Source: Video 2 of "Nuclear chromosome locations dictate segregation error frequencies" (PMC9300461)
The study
The authors use drugs to disturb mitosis in untransformed, diploid human cells and organoids, then use single-cell DNA sequencing, FISH and live imaging to ask whether all chromosomes are equally likely to be mis-segregated.

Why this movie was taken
It is part of the basic description of the drug treatment used before sequencing. RPE1-hTERT cells express H2B-mNeon, a fluorescent histone that marks chromatin, shown here in grey. They are in 62.5 nM Cpd-5, a low dose of a small-molecule inhibitor of the mitotic kinase MPS1, which acts in the spindle assembly checkpoint and in correcting chromosome attachments. A companion movie shows the DMSO control. There is a single panel. The printed clock runs from 9 to 42 min; what counts as time zero is not stated. For this cell line the Methods describe stacks of nine z-slices, 2 µm apart, taken every 1 or 4 min depending on the experiment; which applies here is unclear. No scale is given for this movie.

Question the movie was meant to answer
How do the chromosomes behave as a cell goes through mitosis in low-dose Cpd-5?

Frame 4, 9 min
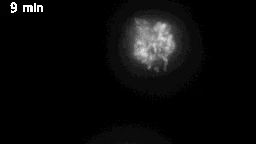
This RPE1 cell has just entered prometaphase: its chromatin, marked by H2B-mNeon, has condensed into distinct chromosomes that have not yet gathered into a metaphase plate. At 0 and 3 min the nucleus was smooth-edged; by 6 min its chromatin was coarser and brighter but still held a round outline, as in late prophase. By 9 min that outline has given way to an irregular cluster, and a few individual arms project from one edge. The nuclear envelope therefore probably broke down between 6 and 9 min, although neither envelope nor spindle is labelled.

A diploid human cell must attach the kinetochores of 46 replicated chromosomes to microtubules from opposite spindle poles. MPS1 helps in two ways. At unattached kinetochores it starts the checkpoint signal that restrains the APC/C, delaying anaphase, and it helps release faulty attachments so they can be remade. Low-dose Cpd-5 should weaken both, leaving less time and less capacity for correction. The movie asks whether chromosomes still congress, and whether any are out of place when sister chromatids separate.

Nothing here is yet abnormal. Scattered chromosomes and protruding arms are expected in untreated prometaphase too, so the projecting ones cannot be called misaligned. The test is whether they join a plate before anaphase begins.

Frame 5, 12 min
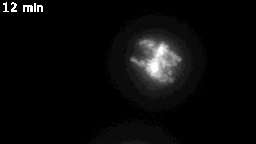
The chromosomes are now congressing: within 3 min the broad cluster has drawn together into a dense, oblique band of chromatin, probably the beginning of a metaphase plate. So fast a rearrangement implies that spindle microtubules have reached the kinetochores, which settles the earlier doubt: the envelope is open and this is prometaphase. H2B-mNeon is brightest along the band most likely because chromosomes now overlap there, not because histone was added.

Congression is incomplete. On one side of the band, a long arm or chromosome reaches outward and a separate group lies beyond a chromatin-poor gap; on the other, looser chromatin still spreads away. If the band is the future plate, the spindle poles should lie to either side of it, and these chromosomes may be nearer a pole, awaiting end-on attachment or transport by motors such as CENP-E.

Low MPS1 activity has not prevented chromosome gathering, and stragglers are still normal at this stage. Whether the weakened checkpoint waits for them is undecided.

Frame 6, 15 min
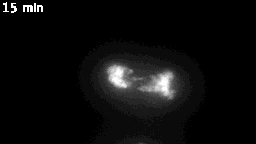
The cell has entered anaphase: its chromatin, a single mass at 12 min, is now two well-separated masses, apparently moving toward opposite poles. The APC/C must therefore have been activated, freeing separase to cut the cohesin holding sister chromatids together. The masses parted roughly across the earlier band, supporting its reading as the forming plate.

Segregation is not clean. A thin strand of chromatin runs from one set into the midzone, apparently joined to that set at its base, and a broad wedge trails from the other. The strand is probably a lagging chromatid or stretched arm, perhaps held back by microtubules from both poles (merotelic attachment); a partial bridge is possible. The wedge may include trailing long arms, which also occur in normal anaphase.

Chromosomes were still scattered no more than 3 min before separation, and no more than about 9 min after the envelope probably opened, so the weakened checkpoint probably did not wait for full alignment. Cells with a weakly active MPS1 mutant likewise enter anaphase with misaligned and lagging chromosomes (PMC2408436). A brief complete plate could have fallen between frames, and no straggler can be traced to the strand.

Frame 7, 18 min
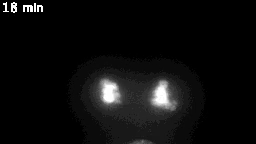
The cell is completing anaphase: the two chromatid sets have tightened into dense masses about 25% farther apart, and the midzone between them is now clear of visible H2B-mNeon. The broad wedge has drawn back into its mass, so it was probably mostly trailing arms. The thin strand has also gone from the midzone, which argues against a persistent chromatin bridge and fits an arm or late-moving chromatid drawn toward the set it was joined to. A dim shoulder on the inner side of that set might be the same chromatin, but the 3-min gap hides its path. Catching up does not show that it reached the correct daughter.

A fainter lobe projects from the outer, pole-facing corner of the other mass, where a similar protrusion was present at 15 min. Trailing arms point toward the midzone, so this is probably a chromosome that stayed near the pole instead of congressing. If so, both sisters may have gone to one daughter, but H2B cannot show this.

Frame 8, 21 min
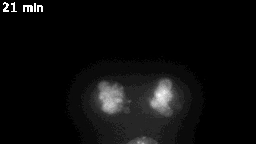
The cell is probably passing into telophase: its two chromatid sets have stopped moving apart and are swelling, each now broader, dimmer and more textured. Early decondensation would spread H2B-mNeon this way as Cdk1 activity falls. The neighbouring interphase nucleus has not dimmed, so bleaching is unlikely, although a focus change or rotation of the masses could contribute.

Two faint pieces of chromatin, a small dot and a larger lump, now lie just off the midzone side of one mass, near the shoulder seen at 18 min. This weakens my earlier reading that the lagging chromatin had fully caught up: it probably reached this side without joining the main set. If the nuclear envelope, unlabelled here, closes around it separately, a micronucleus would form, but it could still merge.

In the other daughter set, the pole-side lobe has dimmed to a shoulder joined to one end of the mass, but it has not drawn in toward the centre, and a fainter patch lies just beyond the mass toward the pole. Either could be the chromosome that stayed near the pole, so whether it will share the main nucleus is open.

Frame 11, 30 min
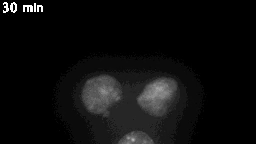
The daughter cells are rebuilding interphase nuclei: over these 9 min both chromatid sets have decondensed into larger, dimmer and smoother-edged bodies. This supports the telophase reading at 21 min. The envelope has probably sealed around most of the chromatin, letting nuclear import swell each nucleus, though neither envelope nor import is labelled. One nucleus is nearly round; the other is more compact, with a blunt point toward its sister. That difference may reflect viewing angle or slower expansion, and says nothing reliable about chromosome number.

A small lump of chromatin still protrudes from the rounder nucleus, probably the larger of the two pieces seen at 21 min. It now touches the nuclear edge in projection, so it could be a nuclear bud or an abutting micronucleus. The small dot met the nuclear edge by 24 min and is no longer separate; a brighter knob on the inner edge may be where it joined. In the other daughter, the pole-side lobe no longer stands apart. A dim shoulder has persisted along that nucleus's flank, which fits inclusion of the lobe but does not prove it.

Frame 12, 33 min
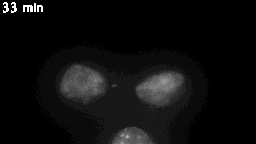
The daughter nuclei are moving apart, mainly because the rounder one has shifted away from its sister. Its daughter cell is probably respreading and pulling its nucleus outward after cytokinesis, though neither cell edges nor cytoskeleton are labelled. This is too late to be anaphase movement. Both nuclei have also changed outline, the more compact one elongating, which fits a soft nucleus under cytoskeletal force or a change in viewing angle.

This movement separates the two chromatin pieces. The larger lump travelled with the rounder nucleus and remains against its edge, so it is probably a bud or a closely held micronucleus. A small piece now lies free on the side facing the sister, near where the bright knob was. If it is the earlier dot, I was wrong to suggest it had joined: it probably only overlapped the nucleus. It is now probably a micronucleus or chromosome fragment, but whether it has an envelope, and which daughter holds it, cannot be seen.

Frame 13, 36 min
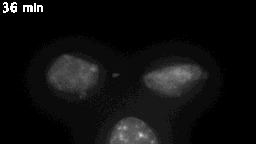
Both daughter nuclei are now being carried outward, not just the rounder one, as expected if both daughter cells are respreading. The neighbouring interphase nucleus shares the field's sideways-on shift, so only the widening gap between the sisters counts as their own movement. The compact nucleus has lengthened along this direction, which fits outward pull, though rotation could contribute.

The small free piece has stayed behind between them while the rounder nucleus moved away, and is still about twice as far from the compact nucleus as from the rounder one. It is therefore not firmly attached to the rounder nucleus, and it probably lies in cytoplasm near the intercellular bridge, in either daughter. The larger lump still stays at the rounder nucleus's edge, so a bud or closely held micronucleus remains likely.

A faint lobe now projects from the compact nucleus's outer end. The pole-side chromosome of anaphase also lay on this nucleus's outer side, but the dim shoulder that followed it runs along the flank, not at this end. The lobe may be that chromosome after the nucleus turned, separate chromatin, a new nuclear bulge, or something revealed by a focus change.

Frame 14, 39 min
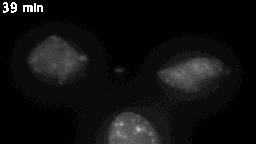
The daughter cells are still pulling their nuclei apart, probably as they respread and migrate away from each other: the gap has widened by nearly 60% in 3 min, while the neighbouring interphase nucleus has barely moved. The rounder nucleus has become angular, as expected if cytoskeletal force is drawing out a soft young nucleus.

The bright knob on its sister-facing side now stands out as a bud, and coexists with the free piece, so the knob was probably separate chromatin rather than merely the dot overlapping the nucleus, as I suggested at 33 min. A chromatin thread too thin to detect could be tugging on it, but a micronucleus abutting the nucleus would look similar. The other lump still follows this nucleus.

The free piece, left behind by the retreating rounder nucleus, now lies closer to the middle of the gap and is slender along the daughter axis, so it may lie in or near the intercellular bridge. The compact nucleus's outer lobe has persisted and travelled with it, making a focus artefact less likely and a bud or attached micronucleus more likely.

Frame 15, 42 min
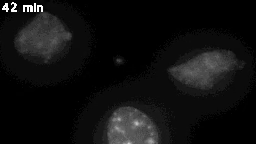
The daughter cells keep drawing their nuclei apart, probably as they spread and migrate: the gap has widened by roughly 40% in 3 min, far beyond the neighbour's small shift. This weakens the chromatin thread I suggested at 39 min. A thread pulling on the rounder nucleus should lengthen its sister-facing bud, yet the bud has become shorter and broader at its base. The free piece, about midway, has also become rounder rather than stretched, though rotation or focus could contribute. It is probably an isolated micronucleus or fragment near the bridge, in a daughter I cannot assign.

The rounder nucleus's other lump and the compact nucleus's outer lobe both persist as buds or attached micronuclei. In this cell, low-dose Cpd-5 did not prevent congression or bulk segregation, but chromatin trailed in anaphase and at least one piece stayed outside both nuclei. The companion DMSO cell instead kept a compact plate for at least 6 min before a clean anaphase and left no visible free piece. That fits a drug effect, but one cell of each cannot establish it, and H2B cannot identify or count chromosomes.

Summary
Before dividing, a human cell must attach each pair of sister chromatids to opposite spindle poles. MPS1 sustains the checkpoint that delays anaphase and helps correct faulty attachments; low-dose Cpd-5 should weaken both. This RPE1 cell condensed its chromatin inside a rounded nucleus from 0 to 6 min, and by 9 min its chromosomes were scattered in prometaphase, the envelope probably having opened between 6 and 9 min. By 12 min most had congressed into a band, with some still outlying. By 15 min the cell was in anaphase, with a thin strand of chromatin, probably a lagging chromatid or stretched arm, trailing from one set and a lobe on the pole-facing side of the other. By 18 min the midzone looked clear, but small pieces reappeared beside one set at 21 min. By 30 min the daughter nuclei had decondensed and swelled, probably inside new envelopes. From 33 to 42 min the nuclei moved apart and lengthened or became angular, probably as the daughters respread. One chromatin piece stayed between them; others remained as buds or attached micronuclei.

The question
In this cell, most chromosomes congress and segregate in bulk, but anaphase begins within about 9 min of probable envelope breakdown, soon after many chromosomes were unaligned, and some chromatin is left out of the main nuclei. The companion DMSO cell took about 40 min from scattered chromosomes to anaphase, held a compact plate for at least its last 6 min, and separated cleanly with no visible free piece. The contrast fits a weakened checkpoint, and Cpd-5 shortened mitosis in mouse tumour cells from 37 to 23 min on average (PMC6008333). The movie answers the question partly. A brief full plate could have fallen between 12 and 15 min, and no straggler can be followed into the free piece. H2B cannot show chromosome identity, number or kinetochore attachment. One cell per condition gives no error rate and cannot prove that Cpd-5 caused these errors.

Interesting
First, a lobe faces the pole at 15 and 18 min, and a lobe on the same nucleus's outer end persists from 36 to 42 min. A chromosome that never congressed may have been poorly incorporated, perhaps with both sisters in one daughter. In another Cpd-5-treated RPE1 cell from the study (Supplementary Video 8), a clump of chromatin stayed off the plate and went with one daughter set as an outer lobe. Continuity here is uncertain, because from 21 to 30 min only a dim shoulder on the nucleus's flank could be followed. Frequent 3D imaging with a centromere and spindle-pole marker, then FISH on the same cell, would test this.

Second, the free piece starts beside the rounder nucleus at 33 min, is left behind near midway as both nuclei leave, and becomes rounder. It may sit near the intercellular bridge, untethered; I am moderately confident it is detached. Membrane, lamin and centromere markers would show its owner, its envelope, and whether it is a whole chromosome.

Third, the neighbouring interphase nucleus has bright chromatin foci that the daughters lack at 42 min. In the DMSO movie, neither the daughters at a similar age nor the neighbouring nuclei have foci this strong, so they probably reflect this neighbour's own state, such as its cell-cycle stage, more than a defect in the daughters; confidence is low. Longer imaging with H3K9me3 and cell-cycle markers would distinguish these.

